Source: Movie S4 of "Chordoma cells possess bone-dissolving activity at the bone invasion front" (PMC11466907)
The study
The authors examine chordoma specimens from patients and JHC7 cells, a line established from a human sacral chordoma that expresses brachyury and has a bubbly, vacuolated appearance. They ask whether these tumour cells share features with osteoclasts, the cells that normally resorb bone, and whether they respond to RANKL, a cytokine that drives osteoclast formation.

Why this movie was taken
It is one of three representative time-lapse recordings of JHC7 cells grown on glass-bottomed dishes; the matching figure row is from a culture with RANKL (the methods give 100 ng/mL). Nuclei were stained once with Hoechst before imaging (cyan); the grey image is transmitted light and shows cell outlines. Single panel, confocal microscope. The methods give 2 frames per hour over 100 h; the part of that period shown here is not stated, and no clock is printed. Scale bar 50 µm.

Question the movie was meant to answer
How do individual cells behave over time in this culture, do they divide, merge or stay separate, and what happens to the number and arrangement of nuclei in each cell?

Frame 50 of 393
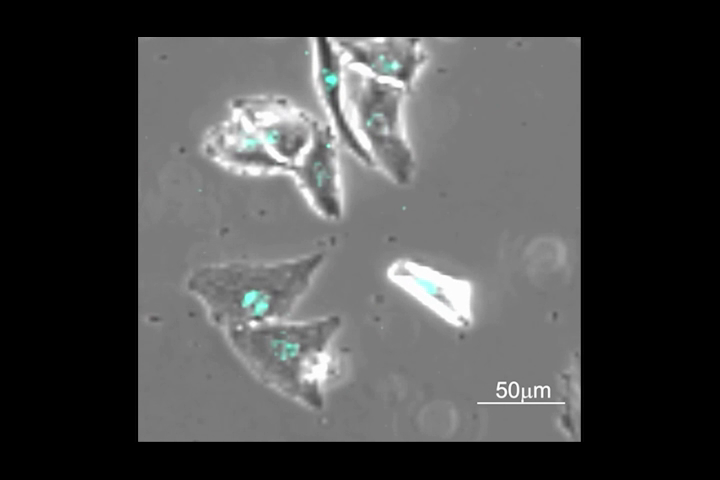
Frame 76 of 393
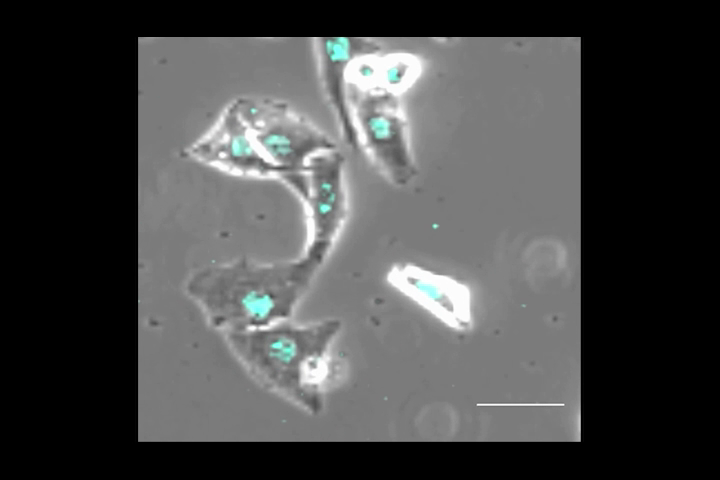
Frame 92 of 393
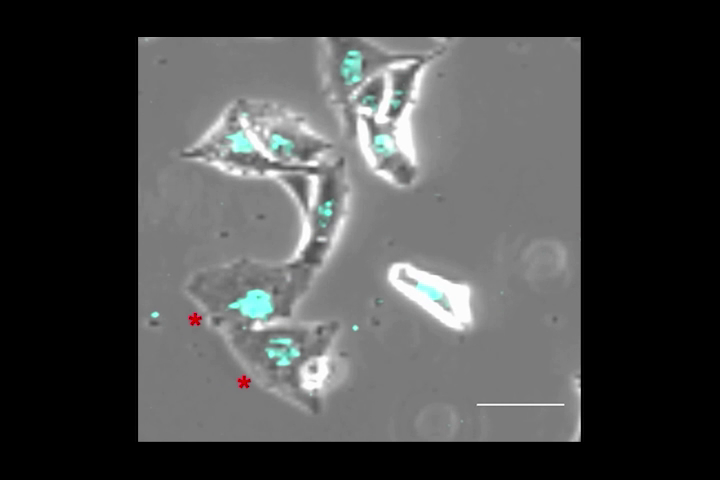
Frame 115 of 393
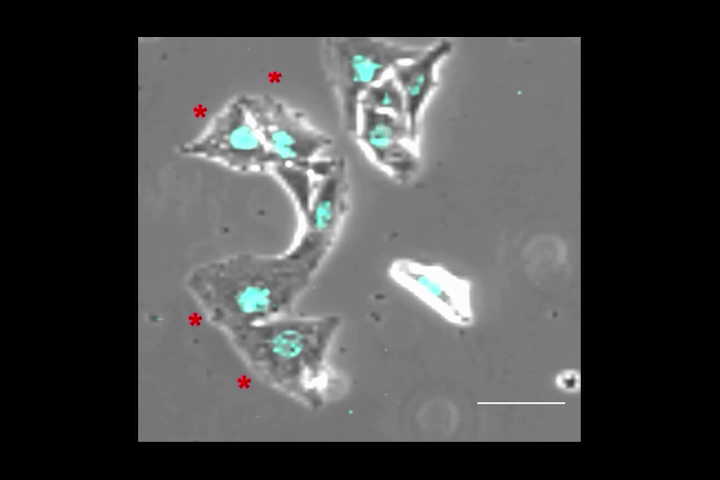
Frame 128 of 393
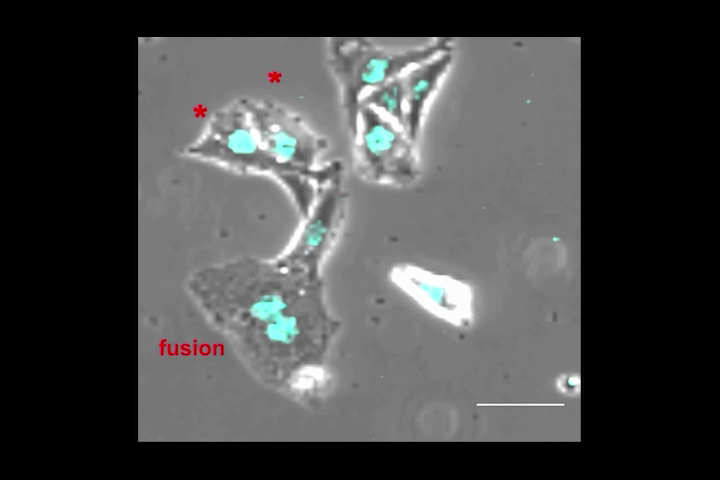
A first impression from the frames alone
Sisters from a filmed mitosis lose their border and become binucleate, although labelled 'fusion'. Seen: one cell divides and its daughters flatten with a sharp ridge between them. The ridge becomes beaded, then is lost between about 134 and 145, leaving two nuclei in one outline to the end. The authors label this as fusion. Inference: the furrow may have closed without abscission and reopened later, or the sisters may have separated fully and then re-fused. The two routes differ for an osteoclast-like claim, because only the second needs a fusion machinery. Sister rejoining through a persistent bridge has been described in other cells, so the interest is its occurrence in chordoma cells and how it is classified.

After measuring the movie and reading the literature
Divided sister cells lose border, labelled fusion
In a movie shown as an example of tumour cells fusing, one of the labelled pairs is the two daughters of a cell that divided on film about 16 hours earlier, so losing the border between them may be a division that came undone rather than a fusion of unrelated cells.

First, what cannot be tested: there is no membrane, midbody or cytosolic marker and no RANKL-free movie, so neither mechanism nor a RANKL effect can be decided here.

The paper presents this movie as evidence that chordoma cells fuse as osteoclasts do. Three pairs carry the label 'fusion' in the movies, two here and one in S3. For one of the three, the recording begins early enough to show the partners' origin: they are sisters. The other two are already paired at frame 1.

The leftmost cell of the upper cluster rounds up, becomes a figure-eight with a nucleus in each half at frame 31, and spreads as two flattened cells that stay pressed together. A straight bright border lies between them. Its contrast is still 94 at frame 135, 31 at frame 138 and near zero two and a half hours later. At that step the nuclei move from about 24 to 20 µm apart; later they drift beyond 34 µm in one outline. The authors' label changes at the same frame. At two frames per hour the border lasted about 16 h after division; the figure's '10 h' heading would give 13 h. A cruder border score, confused by granules, missed the step.

Of five mitoses seen in this movie, one sister pair lost its border, two stayed apart by eye and two were unclear. One neighbour is a warning: a cell that seemed absorbed into the lower binucleate cell later rounded up and divided alone, so a vanished border does not prove merging.

The observation is confirmed; the mechanism is not. I favour an unfinished division that reopened (about 48%), over completed separation followed by re-fusion (27%) and overlap without joining (22%). No binucleate cell re-entered mitosis to settle it.

In the passages read, the paper gives no lineage or scoring rule, and the figure's first panel falls after the mitosis. Sister rejoining is known: late abscission failure in Hodgkin cells, furrow reversal in a sarcoma and, nearest, RANKL-induced incomplete cytokinesis through Akt in osteoclast precursors. RANKL also raises phospho-AKT in these chordoma cells. What is new is one chordoma sister pair labelled as fusion. It raises, but does not show, that the fusion counts in Fig. 2D include unfinished divisions. Tracing lineage back through the existing 100 h recordings would tell.

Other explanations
1. True re-fusion of sisters after finished abscission: about 27%. For: long delay and a sharp, well-formed border. Against: no sign of separation; partners never part. The movie cannot tell this from the leading explanation.

2. No cytoplasmic continuity; the sisters overlap or flatten so the phase ridge vanishes: about 22%, raised after the recheck. For: the third cell in the lower group looked merged, then rounded and divided alone; PMC4416800 reports sisters that seemed to fuse but rounded separately 31 h later. Against: abrupt loss with simultaneous nuclear approach, and nuclei drifting to 34-37 µm apart in one outline over about 39 h. The deciding event, the next mitosis, never comes.

3. Tracking, focus or duplicate-frame artefact: about 3%. Every distinct time point through the event was inspected and other borders stay visible at the same time.

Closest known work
Nearest: PMC4751386 (opened): RANKL causes incomplete cytokinesis as well as fusion in mouse osteoclast precursors, Akt-dependent; 11% of fusions (16 of 145) involved earlier incomplete cytokinesis. Same: RANKL, division-derived binucleation beside fusion. Different: macrophage lineage, 5-min imaging, the two events told apart by tracking.

- PMC4416800 (opened): Hodgkin cells; 3.2% keep a bridge that later broadens into a binucleate cell; 0.8% only appear to fuse. Similar course; different tumour, no RANKL.
- PMC5432067 (opened): cites Rengstl 2013 for re-fusion of tethered sisters. Rengstl itself (PMC3870723) was unavailable.
- PMC2669054 (opened): in myxofibrosarcoma almost all multinucleation is furrow reversal, only one cell seemed to fuse; reversal occurs during cytokinesis, not hours later.

What is left as new: a single chordoma (JHC7) sister pair, with late border loss, labelled as fusion. My searches found no chordoma report.

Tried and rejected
- Ridge detector by component length: box missed most of the ridge; discarded.
- First nuclear-distance measure: window cut off the right nucleus; redone in a check.
- Top-hat border score: did not show the step at t42 because granules keep it high; reported as adverse.
- Same scores on the f76 sisters: tracking unreliable; that comparison stays by eye.
- Mitosis before the lower fusion here and the S3 fusion: both precede the recording.
- Next mitosis of the binucleate cell: none by the end.
- Bridge or midbody: not resolvable.

